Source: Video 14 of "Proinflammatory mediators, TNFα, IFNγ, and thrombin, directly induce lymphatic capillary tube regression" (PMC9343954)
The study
The authors grow human dermal lymphatic endothelial cells in serum-free 3D collagen or fibrin gels, where they form tube networks, and test how proinflammatory mediators and drug mixtures affect established networks.

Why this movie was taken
It is one of a series comparing drug mixtures. Tubes formed for 48 h in fibrin with five growth factors and FIST (forskolin, IBMX, SB239063, tubacin). The medium was then replaced with one containing TNFα (10 ng/ml), IFNγ (10 ng/ml) and thrombin (1 μg/ml), plus forskolin, IBMX, SB239063, TCS HDAC6 20b (replacing tubacin), SB415286 (GSK3β inhibitor) and SB431542 (ALK4/5/7 inhibitor). Single panel, greyscale transmitted light, no fluorescent marker, 10× objective; parts of the gel are out of focus. It covers 48–72 h of culture, one image every 10 min, played at 12 frames/s. No clock or scale bar is visible.

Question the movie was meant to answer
What happens to established tube networks over 24 h with these mediators and this drug mixture present?

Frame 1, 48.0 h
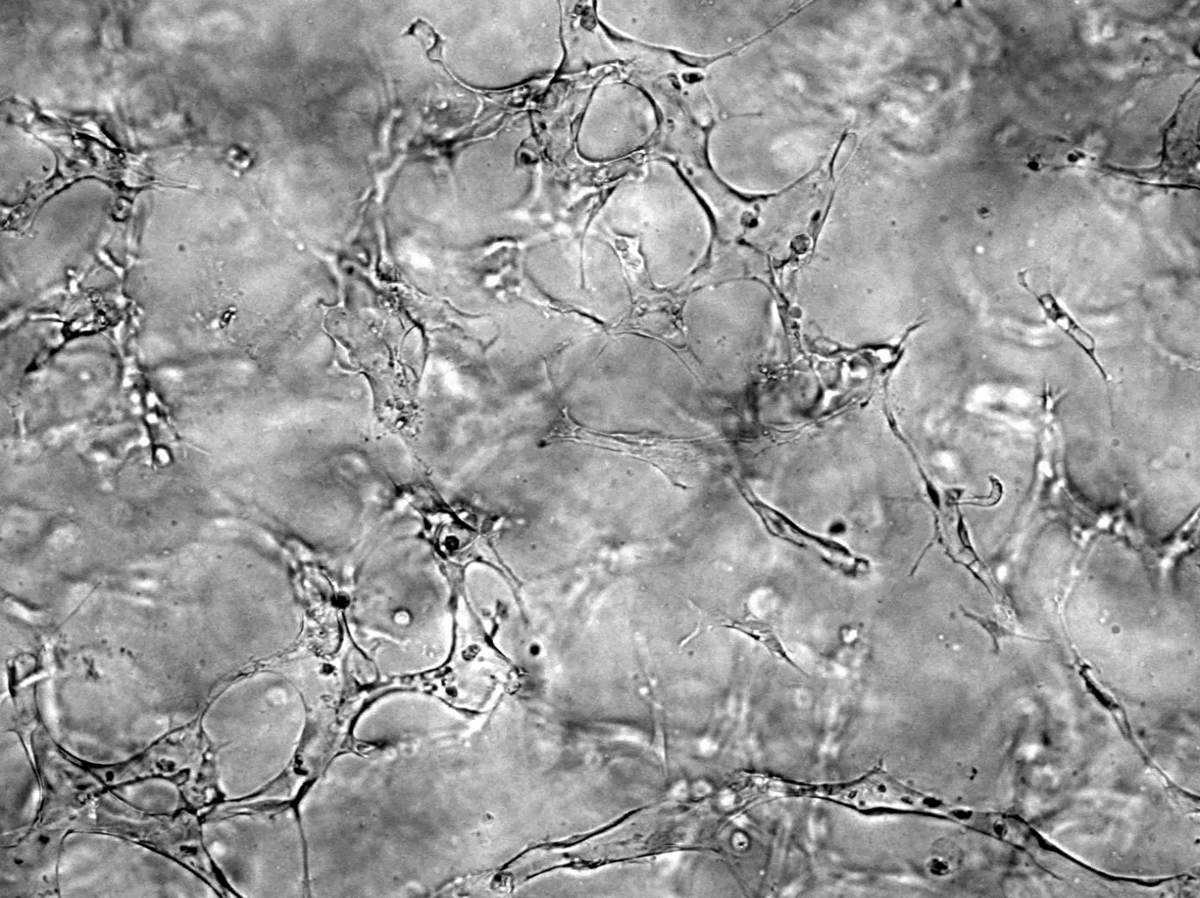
Human dermal lymphatic endothelial cells have assembled into a branched, three-dimensional network inside fibrin after 48 h with growth factors and FIST. In such tubes, cells are held together by VE-cadherin junctions and anchored to the matrix through integrins, while microtubules support long processes and oppose actomyosin contraction. The mediators now threaten that balance: in other endothelia, thrombin drives RhoA-dependent contraction through PAR1, and TNFα with IFNγ loosens junctions and can promote cell death. Against them, forskolin and IBMX raise cAMP, which generally lowers RhoA activity and strengthens junctions; SB239063 blocks p38; and TCS HDAC6 20b should preserve acetylated microtubules. Inhibiting GSK3β and ALK4/5/7 may add protection. The test is whether this mixture keeps the network extended.

At the start, the network is largely intact. Multicellular cords meet at broad junctions, and their smooth, concave edges around rounded cell-free gel suggest they are under tension. A long, wide segment in the lower part of the field probably encloses a lumen, though transmitted light cannot prove it. Fine processes reach into the fibrin from tube ends and sides, and a few elongated cells remain separate. Scattered dark, rounded bodies are probably dead cells or debris already present, so later death must be judged against them.

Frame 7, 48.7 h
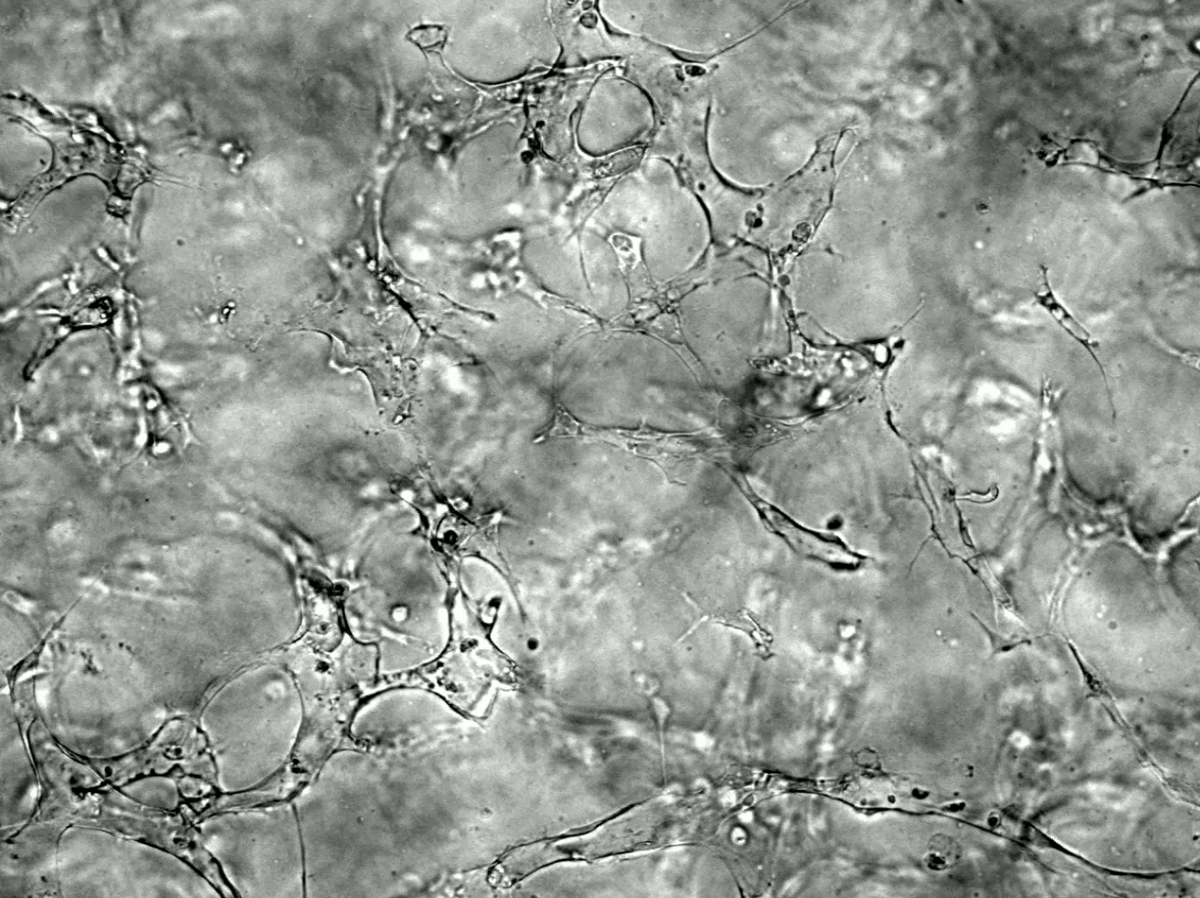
The network holds its architecture through the first 40 minutes while individual cells keep remodelling their edges. Junctions and the gel openings between cords persist, and the long lower segment stays extended, so there is no collective contraction. In blood endothelium, thrombin activates RhoA and contracts cells within about 10 minutes, then wears off within one to two hours (PMC4254100), so this is consistent with cAMP restraining RhoA here. In the companion movie with the mediators and FIST, tubes also hold through this period; as both mixtures contain forskolin and IBMX, the early calm cannot be credited to the newer inhibitors. The delay after medium exchange is also unknown.

Locally, the thin, sheet-like cell region in the left-centre draws its scalloped margin out into a pointed process, and short spikes appear at the end of the neighbouring left-hand cord. The small separate cell in the lower centre goes from a spindle to a bent, more compact body, retracting one side while keeping processes on the other. Such mixed extension and retraction probably reflects ongoing actin turnover and changing adhesion to fibrin, rather than toxicity. TNFα and IFNγ act largely through gene expression, so their effects would be expected later.

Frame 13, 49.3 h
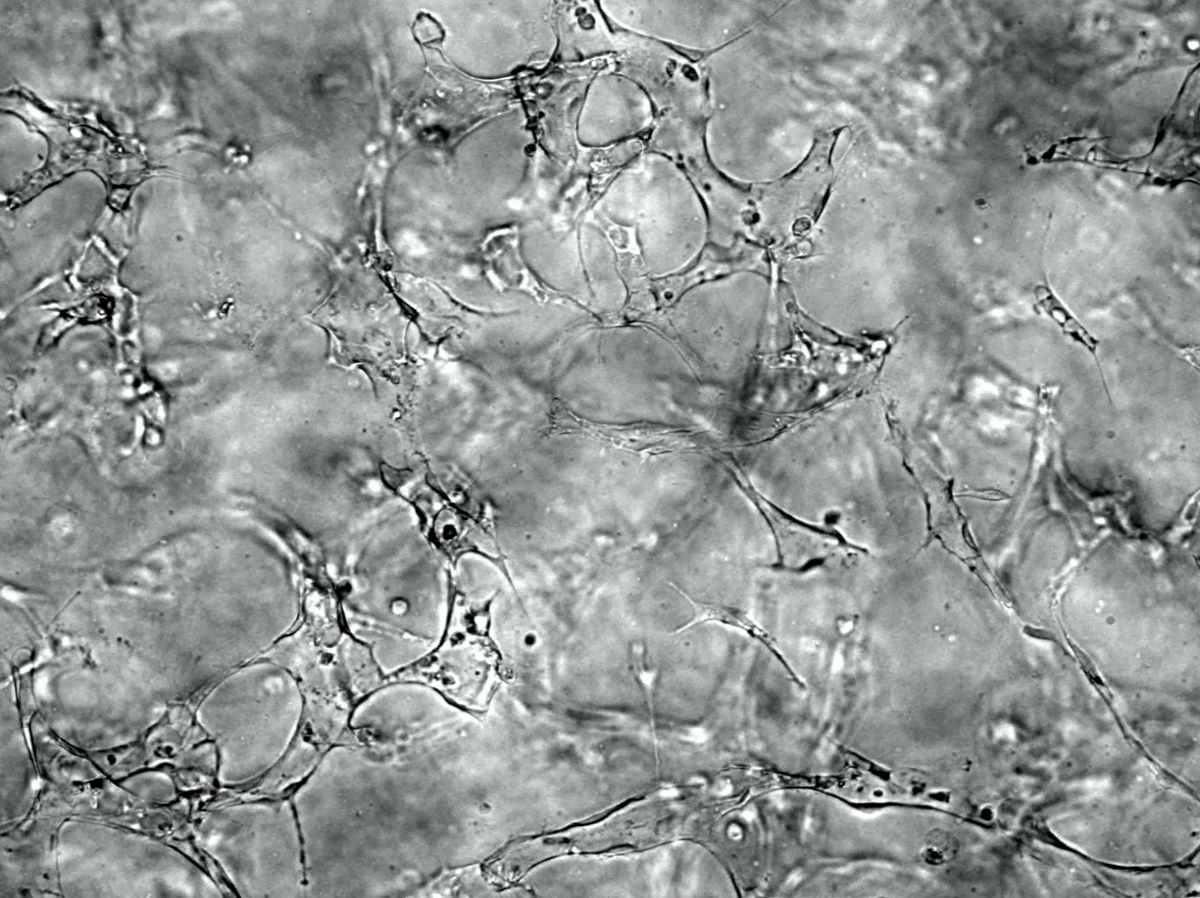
The network stays extended more than an hour into the recording, and its cells are still actively probing the fibrin. The clearest change is at the free tip of the central cord. Its narrow end opens over about 20 minutes into a triangular fan, with two anchored corners and a thin edge between them. This probably reflects Rac-driven lamellar protrusion along one flank, with adhesions holding the corners against tension.

Below it, the small separate cell that had compacted earlier now steadily drives out a long process away from its forked end, so its bending was a reversible step in motility, supporting the earlier reading that it was not toxicity. The isolated spindle cell on the right does the reverse at its lower end, shortening its tail while its body thickens and a fine process reaches upward.

Junctions and openings between cords persist, and the long lower segment remains wide. Protrusion alongside intact cords suggests the drugs are not simply freezing the cytoskeleton, although which inhibitor matters cannot be told here.

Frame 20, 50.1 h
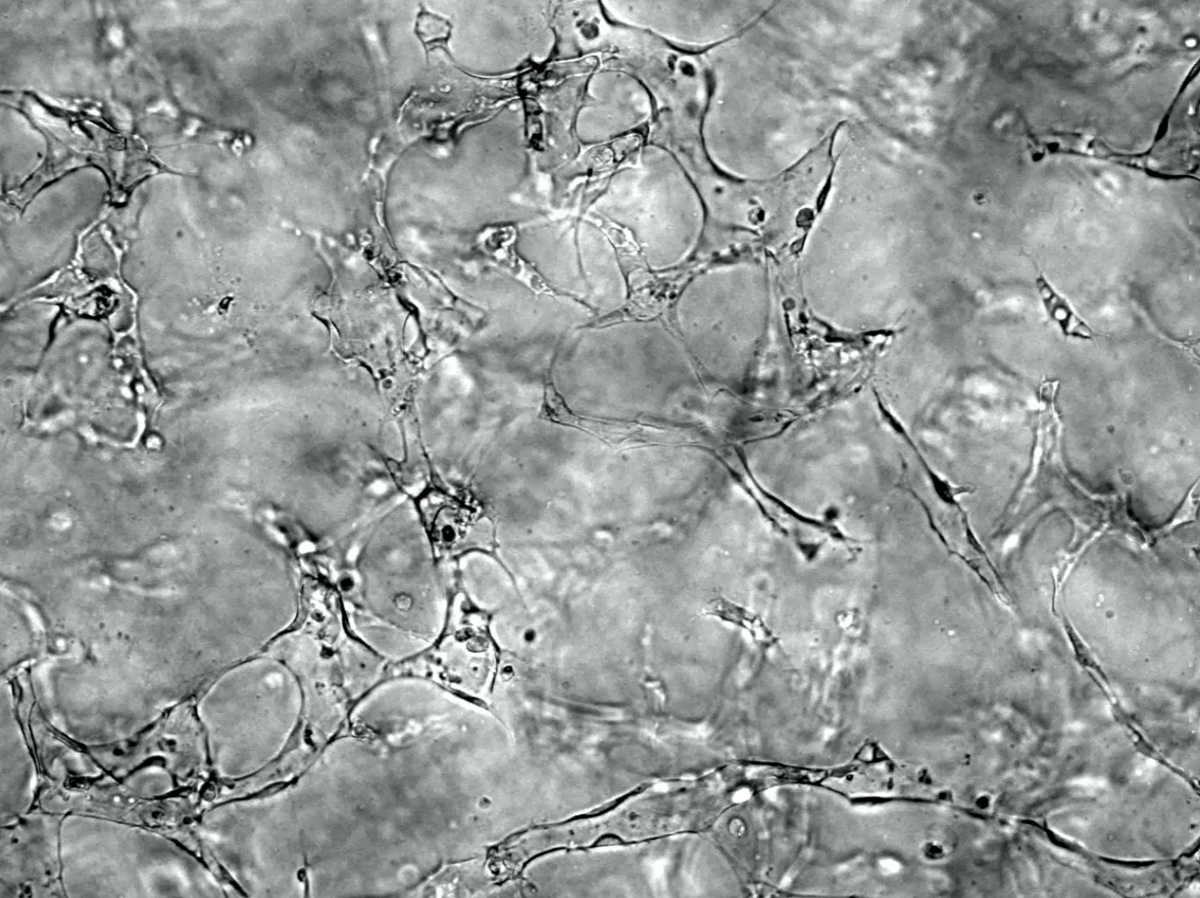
The network still holds, but the balance at its free edges has shifted from extension to retraction. The separate cell in the lower centre shortens its newly extended process, then loses most of its forked front and gathers into a compact, irregular body. The isolated spindle cell on the right also loses its long fine tails. At the central cord tip, the fan persists until about 50.0 h, then folds into a narrow fork with a dense wedge, so it was a transient protrusion.

Actomyosin tension now probably exceeds adhesion to fibrin at these tips, where cells lack neighbours to hold them. That could be the normal motility cycle or early stress; the cells have not fragmented. The diagonal strand on the right now appears interrupted midway, but an abrupt focal shift could hide a thin link there.

The multicellular junctions, rounded openings and long lower segment remain, so this is still local retraction rather than collective contraction.

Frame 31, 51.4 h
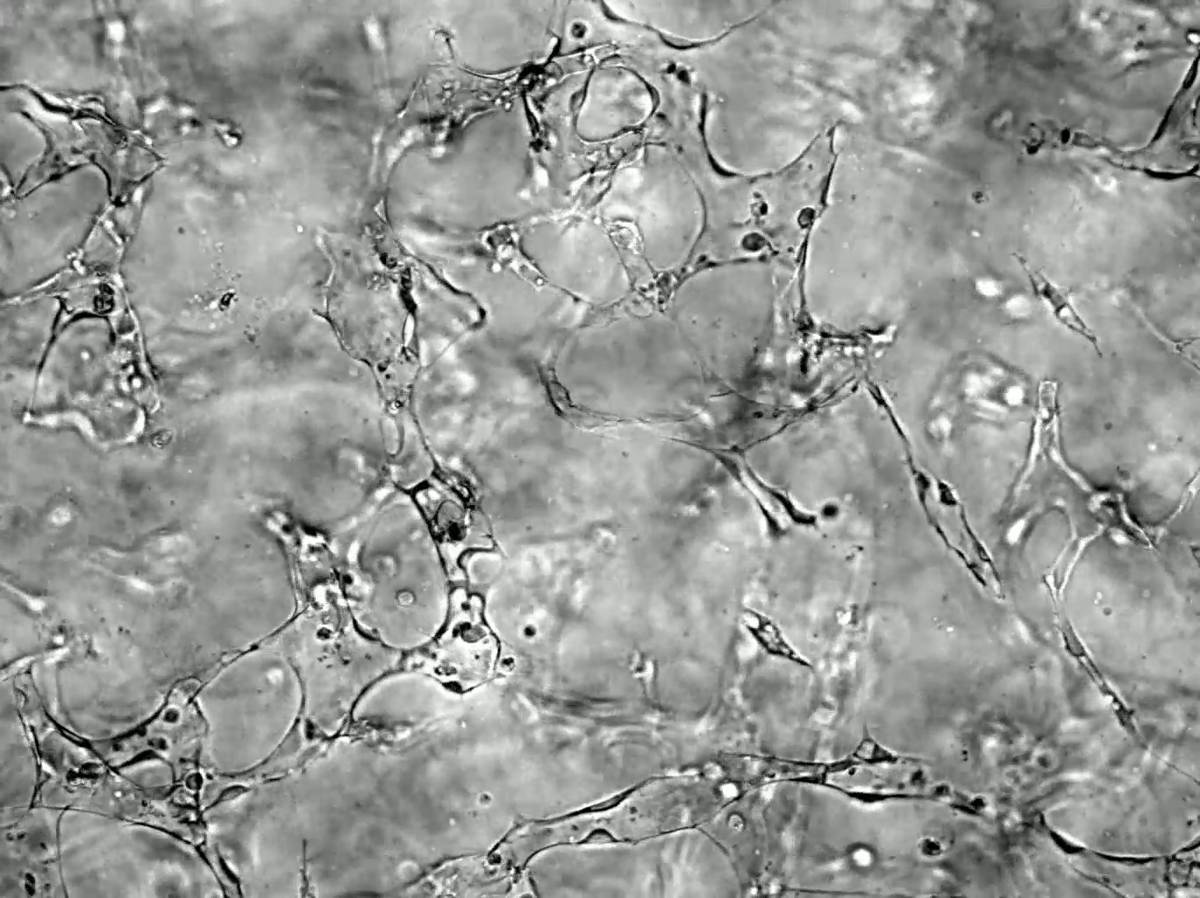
The two isolated cells recover, which makes the motility cycle a better explanation than early stress for their earlier retraction. The lower-centre cell becomes most compact near 50.6 h, then stretches into a spindle by 51.4 h. The right-hand cell narrows and regrows fine tails at both ends. To re-extend this way, each probably needs working actin, microtubule support and fresh fibrin adhesions.

On the right flank of the left-central cord, a scalloped margin becomes hooked and is drawn out by about 51.0 h into a pointed flap, with a straight edge running down to the cord; tension probably straightens that edge between two adhesions. Cells elsewhere trim their free side processes. At the lower-left junction, a long outward spike is withdrawn within about half an hour, leaving a rounded margin, and the curved process above it shortens to a stub later. The central cord tip alternates between fork and wedge but ends shorter. Neighbouring cells hold the junctions in place.

The right-hand strand thins distally to a faint thread by 51.4 h, though a focal change could contribute. The main openings and long lower segment persist, so the network has not collapsed.

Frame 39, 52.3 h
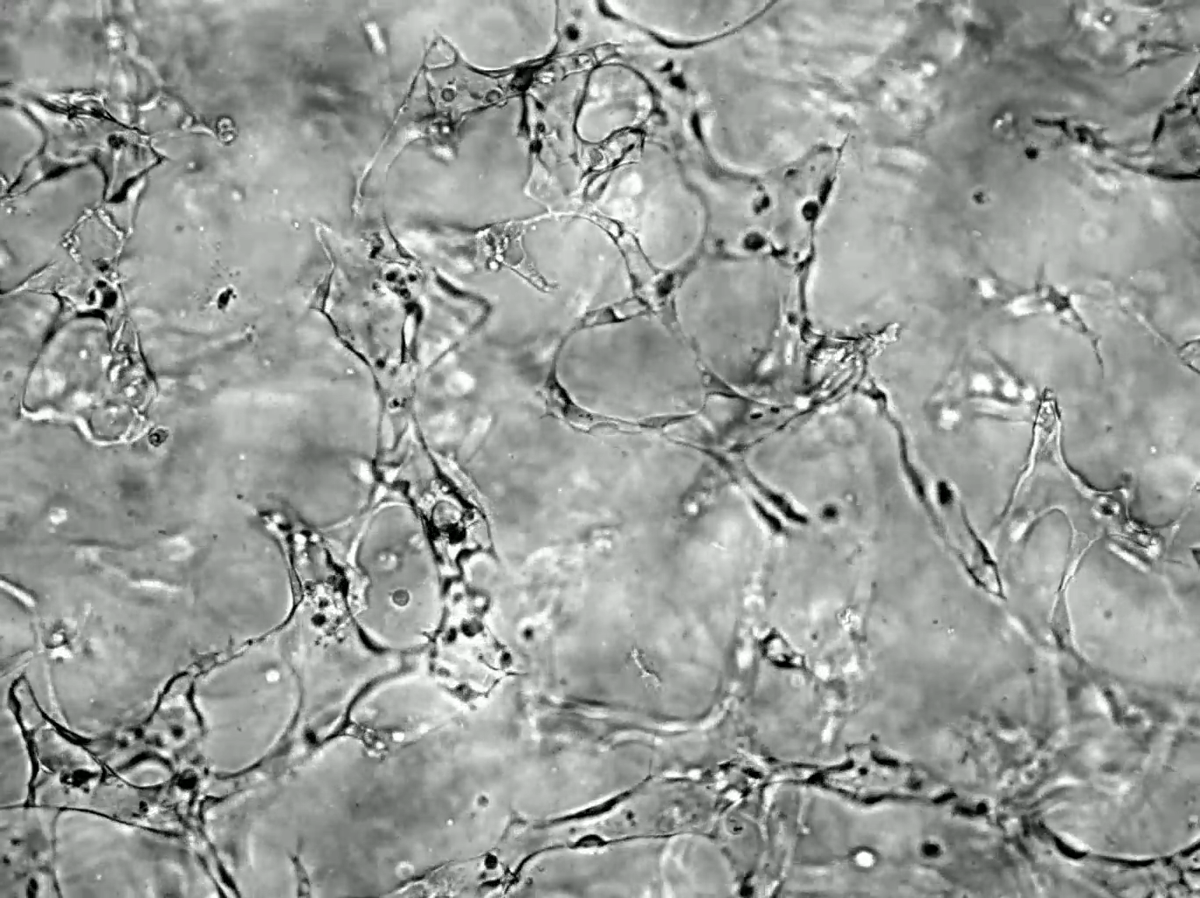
The network still resists collective contraction more than four hours into the recording, while cells on its surface keep reshaping. The pointed flap on the right flank of the left-central cord keeps its reach without lengthening, so its outer adhesion probably holds. On the opposite flank, the scalloped margin straightens by about 51.8 h and ends in a small triangular sheet, which by 52.3 h reaches up toward the link joining this cord to the upper network. The rounded end of the far-left cord puts out short spikes near 51.7 h. These probably reflect local actin protrusion held by fibrin adhesions, with tension straightening the edges between them.

The lower-centre cell shortens again, its spindle becoming a compact, bent body by 51.8 h, so retraction and extension still alternate. The isolated right-hand cell takes on a more branched outline, although focus shifts there.

The central ring's wall looks clearer and more continuous by about 51.7 h, mostly because of a focal shift, though new contacts cannot be excluded; the right-hand strand's earlier thinning therefore remains uncertain evidence of regression. The major openings and long lower segment persist.

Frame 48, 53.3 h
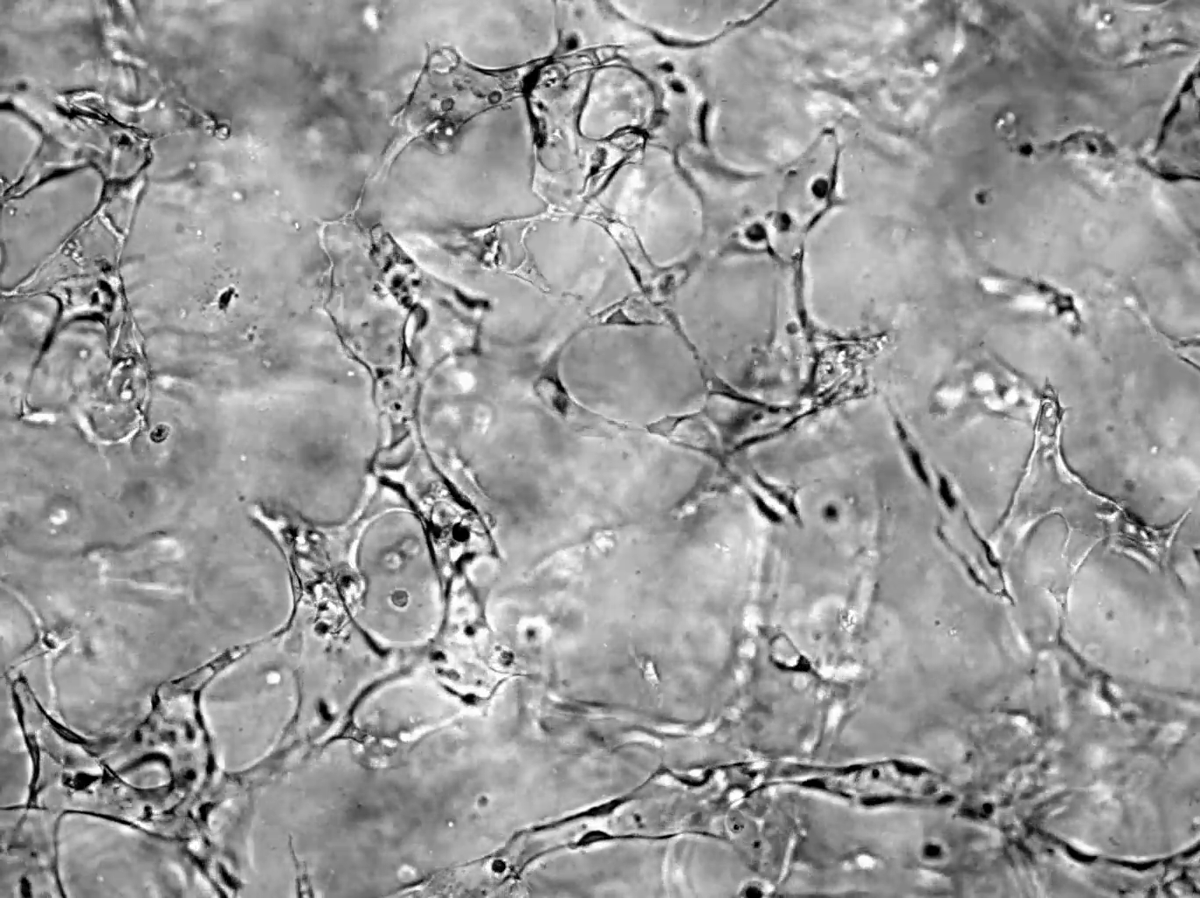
The network still holds tension without collapsing, but it is beginning to thin at some of its weaker links. The diagonal strand on the right reached the central junction at 52.3 h by a narrow neck. That neck fades over the hour, and by about 53.2 h the strand's upper end tapers to a point with no clear bridge. Its cells stay long and thin rather than rounding up, so this looks more like cell–cell separation or extreme thinning than death, probably where few junctions carry the pull. A bridge outside the focal plane remains possible.

At the lower-left edge of the central ring, a cell gathers into a thick, dark corner while the wall beside it becomes thinner; the opening itself stays round. The hooked flap high on the left-central cord draws in and becomes blunter. The isolated right-hand cell keeps its long tail until about 53.2 h, then appears compact by 53.3 h, continuing its cycle.

The long lower segment remains wide and continuous, so losses are still local.

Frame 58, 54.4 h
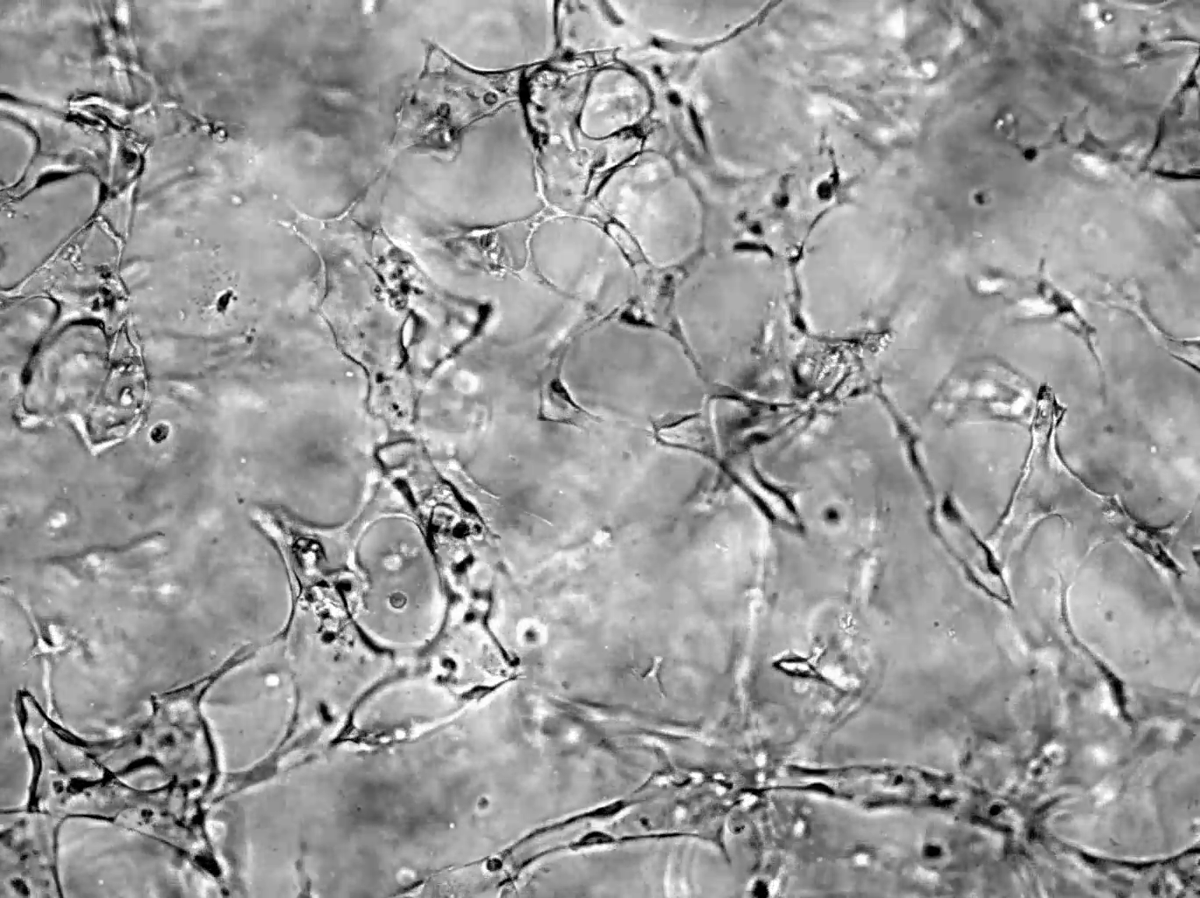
The network loses one thin link and apparently restores another, so its connections are being remodelled without collective collapse. The lower wall of the central ring, already attenuated, is patchy at first, shows as one last fine line at 53.6 h and is open by 53.7–53.8 h. Its left corner cell keeps a short, pointed stub, while the opposite end draws back into a fork. A hair-thin line between them at 54.3–54.4 h could be a retraction fibre or a first probing process. Tension probably exceeded adhesion at a stretched cell–cell contact; neither end fragments, which argues against local cell death as the cause.

Meanwhile, the right-hand strand's upper tip extends back toward the central junction and appears to meet it by 54.4 h. The earlier separation was therefore reversible, or the bridge had been out of focus.

The left-central cord's flap spreads again, and the rounded end of the far-left cord sharpens into a point, consistent with continuing protrusion. The isolated right-hand cell regrows a tail. The upper-right node loses its smooth outline, possibly through retraction, though focus may contribute. The long lower segment remains extended.

